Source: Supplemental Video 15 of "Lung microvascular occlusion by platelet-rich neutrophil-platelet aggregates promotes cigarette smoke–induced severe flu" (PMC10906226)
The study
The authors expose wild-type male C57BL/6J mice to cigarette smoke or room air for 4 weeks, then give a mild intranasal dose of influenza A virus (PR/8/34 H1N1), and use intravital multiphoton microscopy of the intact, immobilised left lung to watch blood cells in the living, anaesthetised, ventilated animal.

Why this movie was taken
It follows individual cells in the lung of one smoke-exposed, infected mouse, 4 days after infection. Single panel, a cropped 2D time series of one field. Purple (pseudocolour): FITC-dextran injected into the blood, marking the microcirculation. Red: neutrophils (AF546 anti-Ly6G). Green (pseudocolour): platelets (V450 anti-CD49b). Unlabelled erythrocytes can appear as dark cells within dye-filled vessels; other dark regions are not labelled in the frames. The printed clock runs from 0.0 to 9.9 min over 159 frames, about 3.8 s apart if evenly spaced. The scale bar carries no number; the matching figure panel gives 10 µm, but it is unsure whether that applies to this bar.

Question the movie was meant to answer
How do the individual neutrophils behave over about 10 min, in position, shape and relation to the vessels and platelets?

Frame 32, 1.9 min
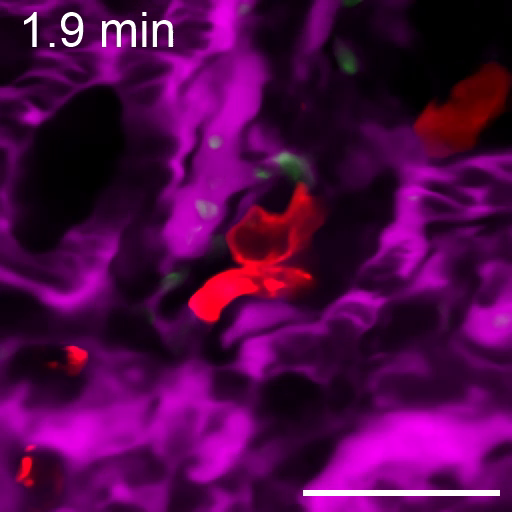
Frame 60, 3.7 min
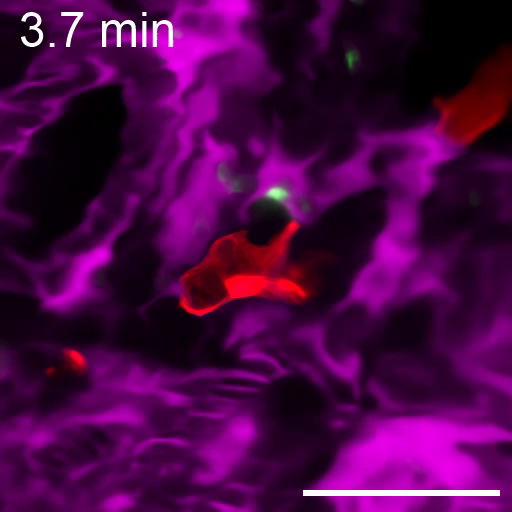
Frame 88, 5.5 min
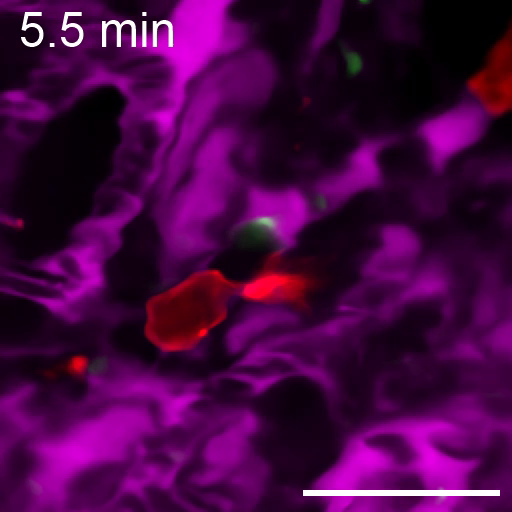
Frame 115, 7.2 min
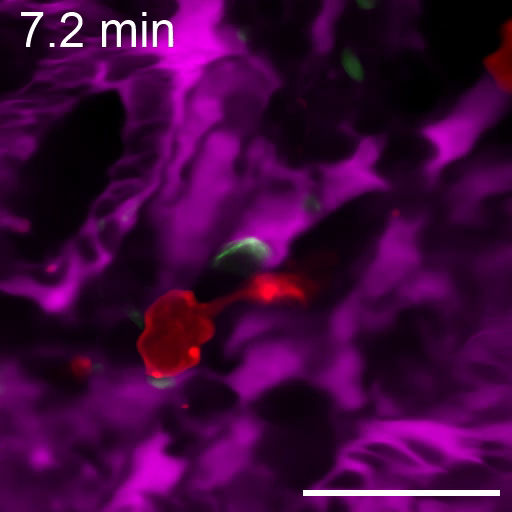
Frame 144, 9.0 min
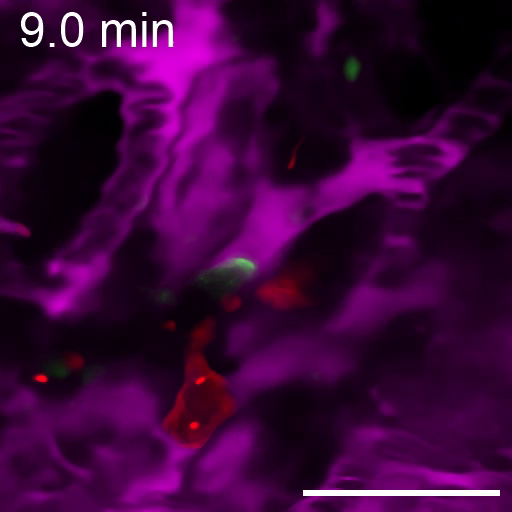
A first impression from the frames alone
A polarised, CD49b-capped unlabelled cell may be following the neutrophil rather than being a passive object with platelets on it. Seen: from about 1.3-1.4 min the body is round. By about 7 min it is an elongated teardrop that has turned along the neutrophil's path. Its CD49b signal stays as one smooth cap at the end away from the neutrophil for over 8 min. In the kymograph its dark body and CD49b edge enter the vacated space and drift steadily the same way, more slowly than the neutrophil. Known: CD49b also marks mouse NK cells, and moving leukocytes can gather surface proteins at the rear. Inference: this could be an NK or other leukocyte with a CD49b-rich rear, moving in tandem with or dragged by the neutrophil. A platelet cap on a trapped erythrocyte remains possible. If it is a leukocyte, some CD49b-based 'platelet-neutrophil contacts' here would really be leukocyte-leukocyte contacts.

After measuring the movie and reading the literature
Unlabelled cell with CD49b rear trails a neutrophil
In one flu-infected lung of a smoke-exposed mouse, one unlabelled cell with the "platelet" stain CD49b capped on its rear end moves along behind a crawling neutrophil for about eight minutes; it may be another white cell, but its identity was not tested and platelets sitting on it, or on a trapped red cell, cannot be excluded.

No label in this movie can say what the trailing body is, and there is one of it. What follows holds for that one body only.

Behind the left-going neutrophil sits a dark, dye-excluding body with CD49b on one end. It is real and long-lived: visible beside the neutrophil's tail within the first few frames, then cupped between the rear arms, then lengthening and turning along the neutrophil's path. The cap was followed in 159 of 159 frames and stays at the trailing pole.

It is not carried by the tissue. Distant landmarks shift 13.5 px while the cap moves 104 px beyond them at an even 12-15 px/min. One nearby patch first seemed to move 67 px, but retested on the vessel wall rather than the dye, neighbouring walls move about 10-18 px. For frames 85-135 the neutrophil-cap distance holds at 101-109 px. When the neutrophil then drops about 45 px, the cap does not jump. That speaks against a rigid tow, but an elastic tail or blood pressure pushing a plug could look the same. Following is therefore seen; crawling is untested.

What is the body? Its dark part is several times larger than red-cell-like holes in the same movie, which favours a leukocyte. Against this, its inferred size of about 7 x 4 um would suit one red cell, and the holes are lower bounds. What is the cap? One graded patch that does not grow suits a surface protein gathered at a cell's rear. Against this, it has a bright apex and streaks, no front rim, is brighter than expected for NK cells, and the images were subtracted and smoothed. Neutrophils in Supplemental Video 8 wear CD49b crescents. I put intrinsic CD49b on a leukocyte at 33%, platelets on a leukocyte at 27%, an erythrocyte at 22%.

It was seen in none of five other movies, sampled by eye.

The paper describes only platelet-decorated neutrophils. Fig 5E contains the body, unremarked, with its green reduced to compact spots. That i.v. anti-CD49b also marks NK cells in living mice is in print (PMC3176312). I found no report of a CD49b-capped cell trailing a neutrophil, which cannot prove absence.

The observation stands; the leukocyte reading is the better bet by a modest margin; NK identity and active following are unproven. One body does not challenge the paper's counts.

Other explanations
1) Platelets spread on an unlabelled leukocyte, about 27%. For: bright apex, streaks, platelets touching nearby, crescents on neutrophils in the same study, and a compact spot in Fig 5E at 7 and 10 min. Against: one continuous patch, no accrual or shedding seen. 2) Trapped erythrocyte with platelet cap, about 22%. For: dye-excluding, deformable, absolute size of the dark part fits, plasma lies on its upstream side. Against: larger than red-cell-like holes in the same movie, which are lower bounds. 3) Endothelial or interstitial cell, out-of-plane neutrophil part, or apparent shift from focus change, about 18%. Against: adjacent walls move about 10-18 px against 104 px. For: single plane, slow tissue and focus change, body area grows 20%. 4) Passive plug or tow, a rival to active crawling, not to identity, about even. For: a neutrophil arm stays on it and plasma advances behind it. Against a rigid tow: no jump at frames 135-145; an elastic uropod could hide one. 5) Cap polarity from antibody reaching only the plasma-facing side: not excluded; green also runs down the tissue flank early.

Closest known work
Nearest, opened in passages: PMC3176312. It shows i.v. anti-CD49b (clone HMa2) labels platelets and also NK cells in live mice, larger and fainter, said not to interfere with platelet analysis. Same: the label ambiguity. Left as new: one polar-capped, otherwise unlabelled body moving with a neutrophil in flu lung. Not opened, abstracts only: PMC8632260 (platelets and neutrophils in influenza lung), PMC2671458 and PMC3619129 (proteins gathering in the uropod), PMC8849286 (NK cells in lung with tumour cells). Searches for NK or lymphocytes moving in tandem with neutrophils gave no match.

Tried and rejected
Tissue drift as the whole cause: rejected with distant landmarks and adjacent walls. The first 'upper channel' track (67 px) was an updating template riding the dye edge (a check against 40). Repeated frames: none. Frame-by-frame cap-tissue correlation: weak, 0.2-0.26, dominated by breathing focus. Accrual: none. My first size comparison with red cells mixed body plus cap with hole cores; redone on the dark part alone, each with its own threshold, which weakened the case against an erythrocyte. Upper-right CD49b oval: small (315 px2), no moving body. Video 8 blob: splits like an aggregate.

